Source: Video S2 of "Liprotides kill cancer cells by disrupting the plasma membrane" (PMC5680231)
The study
Liprotides are complexes of the milk protein alpha-lactalbumin with oleic acid. The authors prepare them at 20 °C (lip20) or 80 °C (lip80), add them to cultured human cancer cells and examine how the cells and their plasma membranes respond.

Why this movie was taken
It is the lip80 member of a pair with a lip20 movie. MCF7 human breast adenocarcinoma cells receive lip80 at time 0 (52 µM in the supplement; the related figure legend says 42 µM). Green is FM1-43, a dye that binds plasma membrane; red is Hoechst-33258, a DNA dye that essentially cannot cross an intact plasma membrane. Both dyes are in the medium before treatment. Single-panel wide-field fluorescence time-lapse, 20x objective, one image every 15 s; the printed clock, apparently min:s, runs from 02:15 to 60:03. No scale bar is shown.

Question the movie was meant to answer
Does lip80 treatment change the staining of the cells by the two dyes over an hour, and if so when, where and in how many cells?

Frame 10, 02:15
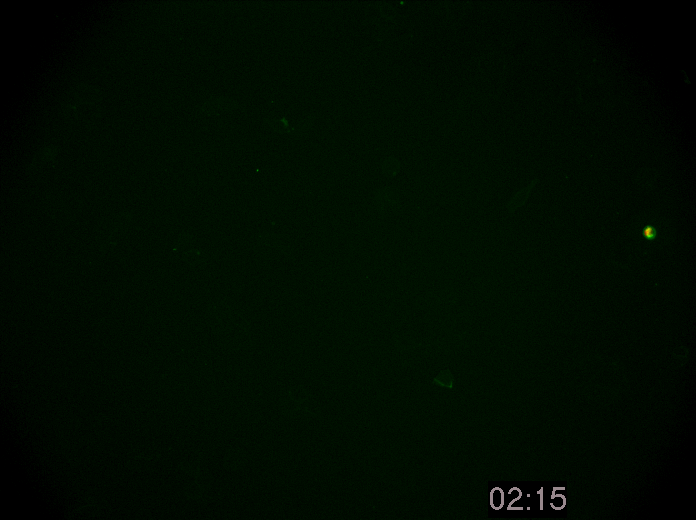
The MCF7 cells are adherent breast epithelial cancer cells, each sealed by a plasma membrane that keeps ion gradients and cytosol in and most charged molecules out. Two dyes test that barrier. FM1-43 fluoresces strongly only once inserted in lipid and should stay in the outer leaflet of an intact cell, entering slowly by endocytosis. If the membrane is breached, it can reach the far larger area of internal membranes. Hoechst-33258 should light up nuclear DNA only where the barrier has failed. In one view of related complexes, the protein mainly keeps oleic acid soluble and carries it to the cell, where the fatty acid does the damage [PMC9075609]; in another, the assembled complex itself deforms membranes, which neither component did alone [PMC4642337]. Either way, lip80 may disturb the bilayer until it leaks.

A little over two minutes after addition, nearly all the cells still appear to hold their barrier. Only faint FM1-43 rims and patches mark scattered, spread cells, barely above the free dye in the medium even after brightening, and their nuclei show no Hoechst. One small, compact body near the edge of the field carries both dyes. It was already stained in the first image at 00:00, so it is very probably a cell that died before treatment.

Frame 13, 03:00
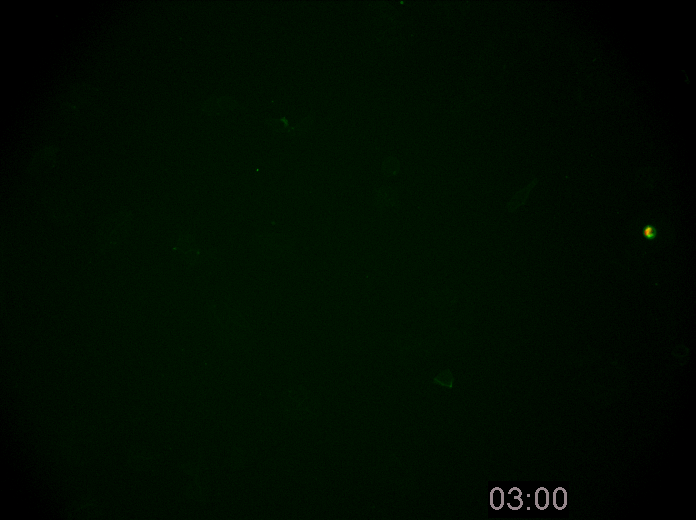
Almost every MCF7 cell still holds its barrier at three minutes. No new nucleus has taken up Hoechst, and the only cell carrying both dyes is the compact body noted earlier, which keeps its size and staining pattern. That fits a cell that died before lip80 arrived. Its steady brightness adds little, because each image appears scaled to its brightest point, which is this body.

FM1-43 outlines of several spread cells on one side of the field are slightly clearer in the last half minute, but the dye in the medium around them also brightens unevenly, so a small shift in focus or illumination could explain it. None of these cells fills with FM1-43, as would be expected if the dye had reached internal membranes. If lip80 is already passing oleic acid into the bilayer, which these dyes cannot show directly, the load is probably still below what opens the membrane to Hoechst.

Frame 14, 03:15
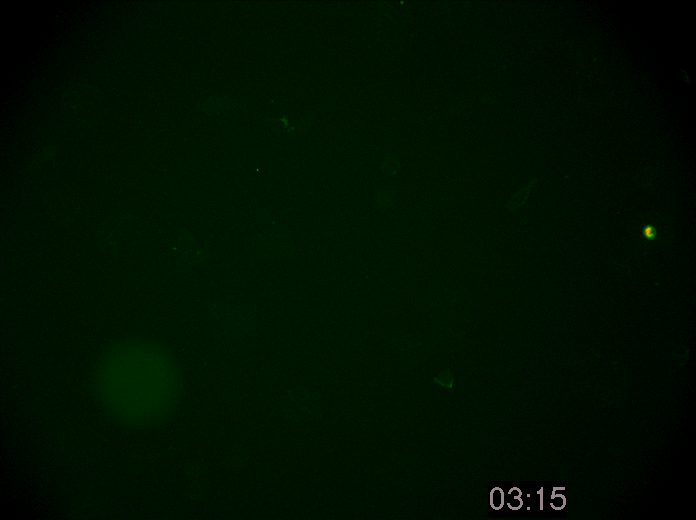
The adherent MCF7 cells still hold their barrier. Over these 15 seconds no further nucleus takes up Hoechst, and the spread cells keep the same faint FM1-43 edges and spots without filling inside. The compact double-stained body is also unchanged, which again fits a cell that had already died.

The one new FM1-43 signal is a broad, soft disc, absent 15 seconds ago and several times wider than the compact body. It has no rim, nucleus or cell outline and lies far out of focus, so it is probably something floating above the cell layer that has drifted in, and should not be read as a cell swelling or filling with dye. FM1-43 brightens in any lipid, so a detached cell, membrane debris or a clump of liprotide or oleic acid could all give this signal. No Hoechst is evident in it, but blur this strong could hide a stained nucleus.

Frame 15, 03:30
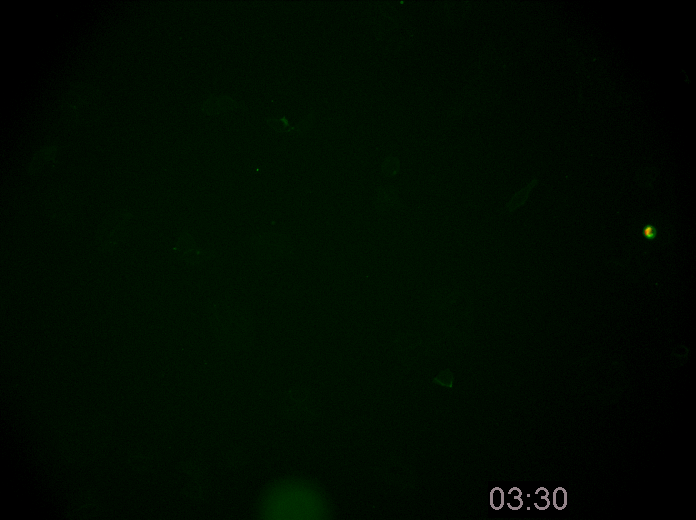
The adherent MCF7 cells still keep their barrier at three and a half minutes. No new nucleus takes up Hoechst, and the double-stained compact body is unchanged. Brightening brings out some two dozen spread cells with FM1-43 on edges and in faint patches, but none shows a sudden internal rise. The dye therefore still seems largely limited to the cell surface, perhaps with some early endocytic uptake. If oleic acid is entering the bilayer, it has not yet made it leaky enough for Hoechst to reveal.

The soft FM1-43 disc has left its earlier place, and what is probably the same object now lies at the field edge, several cell lengths away, while the attached cells have not moved. That shift in 15 seconds is far too fast for crawling and supports something carried by flow in the medium. It looks slightly smaller, so it may be closer to focus, but it remains too blurred to tell a detached cell from a lipid clump.

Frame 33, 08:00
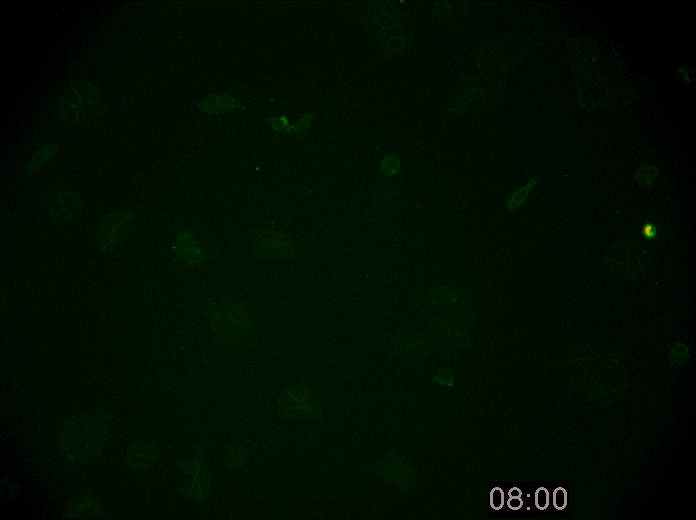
The MCF7 cells are steadily taking FM1-43 into their membranes while still excluding Hoechst. Between 03:30 and 08:00 almost every group of cells brightens gradually, without a jump, while the medium brightens much less. The dye is clearest along cell edges and the lines where neighbours meet, where two membranes stand edge-on, with a weaker haze over the cell faces. These contacts correct an earlier reading: many of the "spread cells" are small epithelial islands of several joined cells.

So slow and shared a rise fits dye still partitioning into accessible membrane, probably with some endocytosis. Oleic acid from lip80 could be loosening lipid packing and aiding insertion, but dye equilibration alone could do this, and slightly better focus may sharpen the lines. No cell fills abruptly and no new nucleus stains, so gross rupture is not evident. The double-stained body is unchanged, and the floating object has left the field.

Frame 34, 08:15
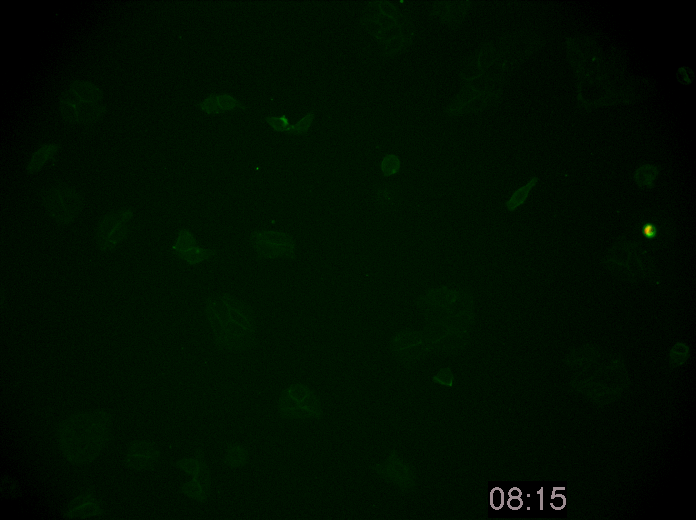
The MCF7 cells did not visibly change over these 15 seconds. Their membranes still exclude Hoechst, since no further nucleus stains, and FM1-43 keeps the same weak edge and contact pattern in the islands and in the single spindle-shaped cell, with no blebbing, rounding or sudden filling. This steadiness supports the earlier reading that the rise since 03:30 is gradual, too slow to see between neighbouring images. It does not separate simple dye equilibration from a slow loosening of the bilayer by oleic acid.

In the double-stained body, Hoechst fills only part of the interior, as an off-centre, roughly crescent-shaped mass beside strongly FM1-43-stained material. That would fit collapsed, condensed chromatin in a shrunken dead cell whose internal membranes are open to dye, although 20x wide-field blur limits how far its shape can be read. The same arrangement was present at 00:00, so this is not a cell now responding to lip80.

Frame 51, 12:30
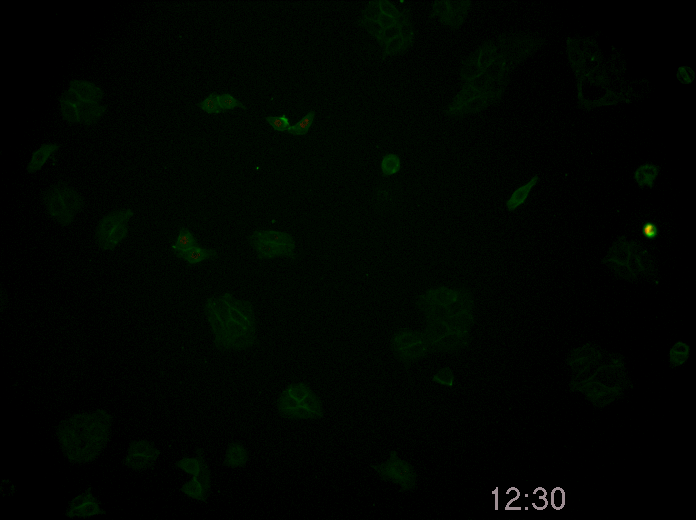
The first adherent MCF7 cells are losing their barrier. By 12:30, about six nuclei in three two-cell groups carry faint Hoechst. Traces appear in two of these pairs from about 10:30 and grow slowly. The larger rise in the final 15 seconds occurs in all these nuclei at once, so it probably owes more to display scaling than to the cells. The signal is much weaker than in the old dead body, as expected if dye has only begun to leak in. These cells stay spread, without bursting or rounding, so small or transient membrane defects are likelier than lysis.

FM1-43 has also risen in nearly all the islands while the medium has not steadily brightened. In the Hoechst-positive cells it forms a haze around the nucleus, probably on internal membranes, and a similar haze outlines dark nuclei in islands that still exclude Hoechst, such as the lower-left four-cell group. FM1-43 therefore seems to get inside before Hoechst leakage is detectable, by endocytosis or across a disturbed bilayer. Without an untreated control, the movie cannot say which.

Larger islands and the single spindle cell still exclude Hoechst. Small groups may expose more membrane per cell, but local dose or uneven illumination could also explain the clustering.

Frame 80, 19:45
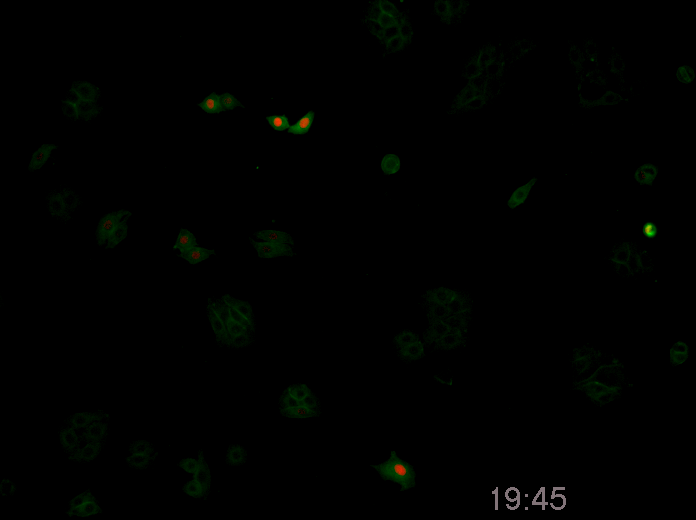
The MCF7 barrier now fails cell by cell, in two steps. The pair next to each other shows this best: both nuclei began faint, one became strongly Hoechst-positive between about 13:15 and 15:00, and its neighbour followed only between 16:00 and 17:30. A star-shaped cell elsewhere went from undetectable to bright between 13:45 and 17:15, and a fourth cell brightened after 18:30. FM1-43 fills each of these cells too, probably by reaching internal membranes. A slow leak therefore seems to give way to a much larger opening, perhaps once accumulated oleic acid or failed repair passes a threshold. Calcium entry is not required, since cells in the companion calcium-free lip80 movie also take up Hoechst. The cells remain spread, so they become permeable without bursting.

The step is not inevitable on this timescale: another pair has stayed faint for seven minutes. About five more nuclei now leak faintly, including one in a compact multicellular island, so larger islands are not exempt. Most cells, including the spindle, still exclude Hoechst, yet in many islands FM1-43 now rings dark nuclei as well as marking contacts. It has probably entered these cells ahead of detectable Hoechst. The dimmer medium may partly reflect display scaling, so how much their FM1-43 has changed is uncertain.

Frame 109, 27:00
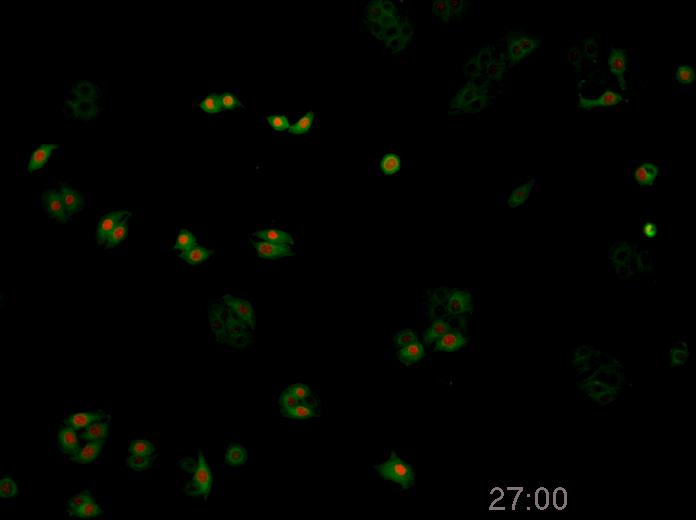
Barrier failure has become widespread: roughly a dozen MCF7 nuclei carried Hoechst at 19:45, and about fifty do by 27:00, many still faint. Neighbours fail separately. In one two-cell group, one nucleus brightens sharply between 21:00 and 22:15 while its partner lags by minutes. In the lower-left four-cell island, staining starts in one cell and soon involves the others. Each membrane probably reaches its own limit as oleic acid accumulates or repair falls behind.

FM1-43 rises with Hoechst, filling the cytoplasm around the nucleus as expected if it reaches internal membranes. The rounded single cell changes from a rim to filled. Most cells keep their spread outlines and nuclei do not fragment, so permeabilization still does not look like bursting.

I should soften the two-step reading: some cells jump, but others brighten steadily over several minutes. The pair that had stayed faint has now also stained strongly. The spindle cell shows at most a hint of Hoechst, and several islands, mostly on the right, still largely exclude it.

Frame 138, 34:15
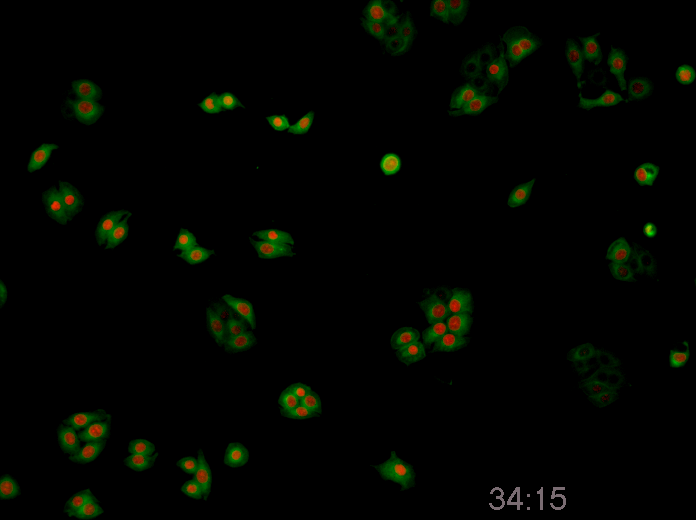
The MCF7 barrier is now failing in most of the remaining cells, including ones inside the larger islands. The spindle cell, which held out for about 27 minutes, stains gradually and is strongly Hoechst-positive by 34:15, so it was delayed rather than resistant. In the right-hand island below the dead body, one nucleus turns faint at about 30:30 and bright by 33:00, and its neighbour only begins by 34:15. The central island also fills cell by cell. This staggering again suggests that each membrane gives way separately, probably as its own oleic acid load outruns repair.

In that right-hand island, FM1-43 haze is visible around a still-dark nucleus shortly before Hoechst appears, which may mean membrane disturbance precedes the larger leak, although Hoechst could simply be below detection. An FM1-43 arc standing off the same cell may be a bleb.

Early-stained cells have largely plateaued and keep their outlines, as expected once dye binding nears its limit. The lower-right island holds longest, with only faint nuclear staining, and scattered cells in the upper islands still exclude Hoechst.

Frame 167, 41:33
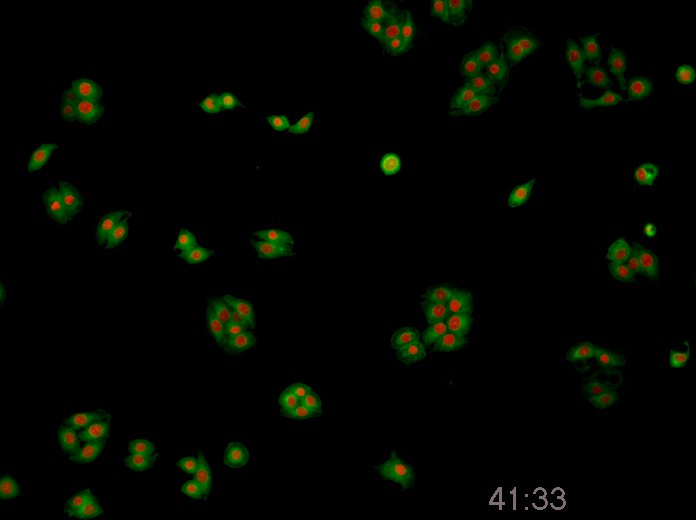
More of the remaining intact MCF7 cells now lose their barrier, mostly within the larger islands. In the right-hand island below the dead body, the two remaining nuclei take up Hoechst together from about 37:30. The dim cells of the upper islands follow between about 36:00 and 39:00, and the last cells of the central islands start at about 38:45 and are still filling at 41:33. The cell enclosed by the upper-right group stays dark until about 40:00, then stains quickly, passing half its later brightness by 41:33. FM1-43 fills each cell as Hoechst enters, and outlines persist, so permeabilization without bursting still fits.

Several cells inside the lower-right island still exclude Hoechst while touching leaky neighbours. Failure therefore does not pass promptly through contacts; crowding may limit exposed membrane or lip80 supply.

The upper-left group shows how easily intact cells are missed: two of its four cells, dim outlines until now, stain only from about 40:30. So far, nuclei in one- or two-cell groups have mostly stained earlier than those in larger groups, in both halves of the field. Cells on the left have also tended to stain earlier, so local conditions may contribute as well as group size.

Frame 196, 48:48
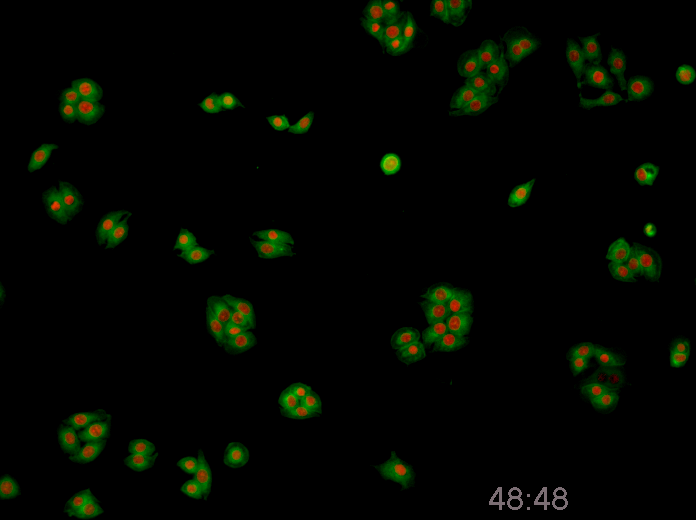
Late holdouts among the MCF7 cells now lose their barrier. In the lower-right island, the left-hand cell starts taking up Hoechst at about 45:00 and is bright by 48:48, with FM1-43 rising alongside. Of the island's two central nuclei, one carries only traces from about 46:30, and both begin to stain clearly between 48:00 and 48:48. Such close timing could mean one binucleate cell sharing a cytoplasm, or two neighbours failing by chance together. Surrounded by leaky cells for many minutes, they were delayed rather than resistant. A dark gap beside them may hide another intact cell.

At the right edge, a thin FM1-43 arc proves to outline an intact neighbour, whose nucleus stains faintly from about 45:00 and strongly after 47:15. As it does, a pale FM1-43 haze begins to spread beyond its free side. Another late nucleus appears in the top group. Dim cells of the upper-left group reach near-plateau, so almost every recognisable cell is now permeable.

Most cells keep their footprint, but the rightmost cell of the island below the dead body gains a smoother, slightly bulging FM1-43 margin, probably blebbing or swelling after permeabilization.

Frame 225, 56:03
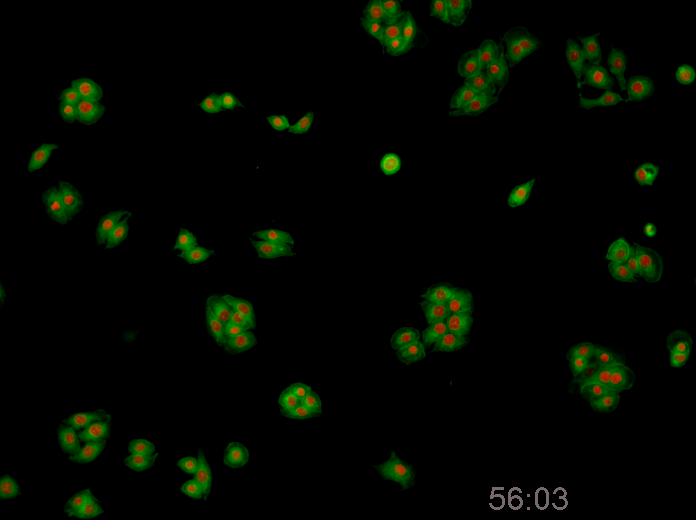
The MCF7 cells' last barriers continue to fail in the lower-right island. Its two central nuclei go from faint to bright together between 48:48 and about 51:18, while FM1-43 fills the cytoplasm around both. This matched course, with no clear boundary between them, favours one binucleate cell with a single shared membrane, though two closely joined cells remain possible.

The dark gap beside them does hold another cell, almost invisible while intact, whose nucleus begins taking up Hoechst only at about 55:45 as FM1-43 appears around it.

Permeable cells are also changing shape. The pale FM1-43 haze beside the upper cell of the right-edge pair grows steadily from about 49:00 into a smooth, round bulge, roughly doubling in area by 56:03, and a similar margin rounds out from the binucleate-looking cell. Hoechst stays in the nuclei, so these are probably large blebs, with membrane lifting off the cortex as water enters or lip80 weakens its anchorage. The related complex HAMLET raises blebs on most lung cancer cells within about seven minutes [PMC4642337]; here they are few and follow Hoechst entry. Most other cells are at plateau and stay attached, so general disintegration is not evident.

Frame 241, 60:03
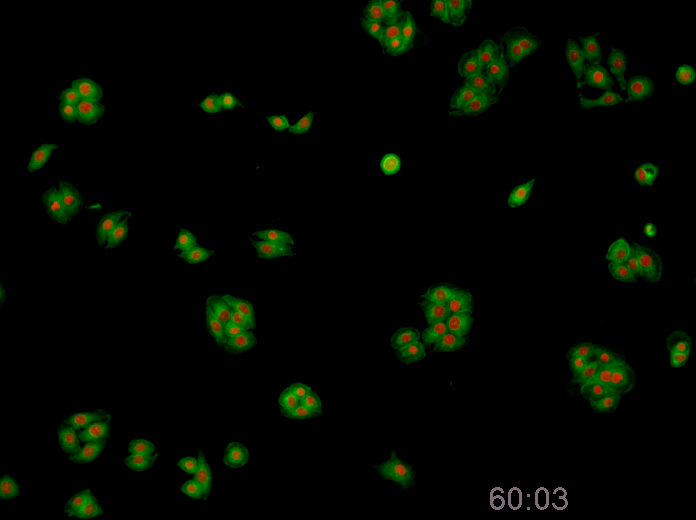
The last recognisable MCF7 cell to hold out, in the gap of the lower-right island, now loses its barrier. Its nucleus goes from barely stained at 56:03 to clearly Hoechst-positive by about 58:00 and keeps brightening to 60:03, while FM1-43 fills its cytoplasm. It failed many minutes after the leaky neighbours it touches, again suggesting that each membrane reaches its own limit.

Elsewhere the cells are at plateau, still attached, with compact, unfragmented nuclei. The large bulges persist, with little further growth. No nucleus loses Hoechst, but DNA-bound dye would remain even if a membrane resealed, so this does not show that the openings persist.

A small FM1-43-positive, Hoechst-negative sliver drifts in and comes to rest beside a left-hand pair; it is probably membrane debris or lipid, not a cell protrusion.

Within the hour, essentially every visible cell became permeable, asynchronously and without general disintegration. Progressive oleic acid loading fits this, but the movie alone, lacking an untreated control, cannot prove it.

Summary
MCF7 cells rely on a sealed plasma membrane, and lip80 treatment is followed by gradual, cell-by-cell failure of that barrier. Until about 08:15, FM1-43 slowly accumulates on edges and contacts while nuclei exclude Hoechst, except in one body already stained at 00:00 and so very probably dead. The first traces of nuclear Hoechst appear at about 10:30–12:30; roughly a dozen nuclei carry it by 19:45 and about fifty by 27:00. Most recognisable cells are permeable by 41:33, and the last, in the lower-right island, fails between about 55:45 and 60:03.

FM1-43 fills each cytoplasm as Hoechst enters, probably by reaching internal membranes. Some cells brighten steadily and others jump, as if leakage outruns repair. Oleic acid loading of the bilayer would explain this, but the dyes do not show it directly. Cells stay attached with compact nuclei, although a few bulge late. Each image appears scaled to its brightest point, which limits what intensities and plateaus can say; onset order is safer.

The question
Yes, staining changes in both dyes. FM1-43 goes from faint edges (02:15, 03:30) to filled cytoplasm, and Hoechst goes from almost no nuclei to essentially every recognisable cell, roughly 90 nuclei, at 60:03. Hoechst entry begins at about 11–12 minutes, mainly in small groups and isolated cells (19:45), and ends in the lower-right island, still partly dark at 41:33. The movie answers when, where and in how many cells clearly, though faint intact cells make counts approximate. It answers only partly whether lip80 is the cause: there is no untreated control or pre-treatment record, and dye entry alone does not prove death. The companion lip20 movie shows much the same course, so nothing here is special to lip80. In a companion movie at a higher lip80 dose, cells lose cytosolic GFP as Hoechst enters, so the openings there pass a protein.

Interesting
First, neighbours touching leaky cells stay dark for many minutes, while two nuclei apparently sharing one cytoplasm stain together. Nuclei in one- or two-cell groups start at a median of about 23 minutes and those in larger groups at about 31, a gap seen in both halves of the field. Permeability may be set by each cell's own lipid load or repair capacity, with crowding delaying it. The staggering is clear; crowding as its cause, and the binucleate reading, are tentative, and the left side also starts earlier. Tracking a membrane marker, labelled oleic acid and calcium at different densities would test this.

Second, smooth FM1-43 bulges grow from a few already permeable cells, notably at the right edge from about 49:00 to 56:03 and still present at 60:03. Membrane may be lifting off the cortex as water enters. I am confident of the bulges, but less of the mechanism. Actin imaging and osmotic protectants could test it. Calcium entry is not needed for the dye entry itself, which also happens in the companion calcium-free movie.

Third, FM1-43 haze rings dark nuclei in many islands before Hoechst is visible (12:30–34:15). Membrane disturbance or endocytosis may come before larger leaks, but Hoechst sensitivity could explain the order. Size-graded dyes, endocytosis inhibitors and an untreated control would help.

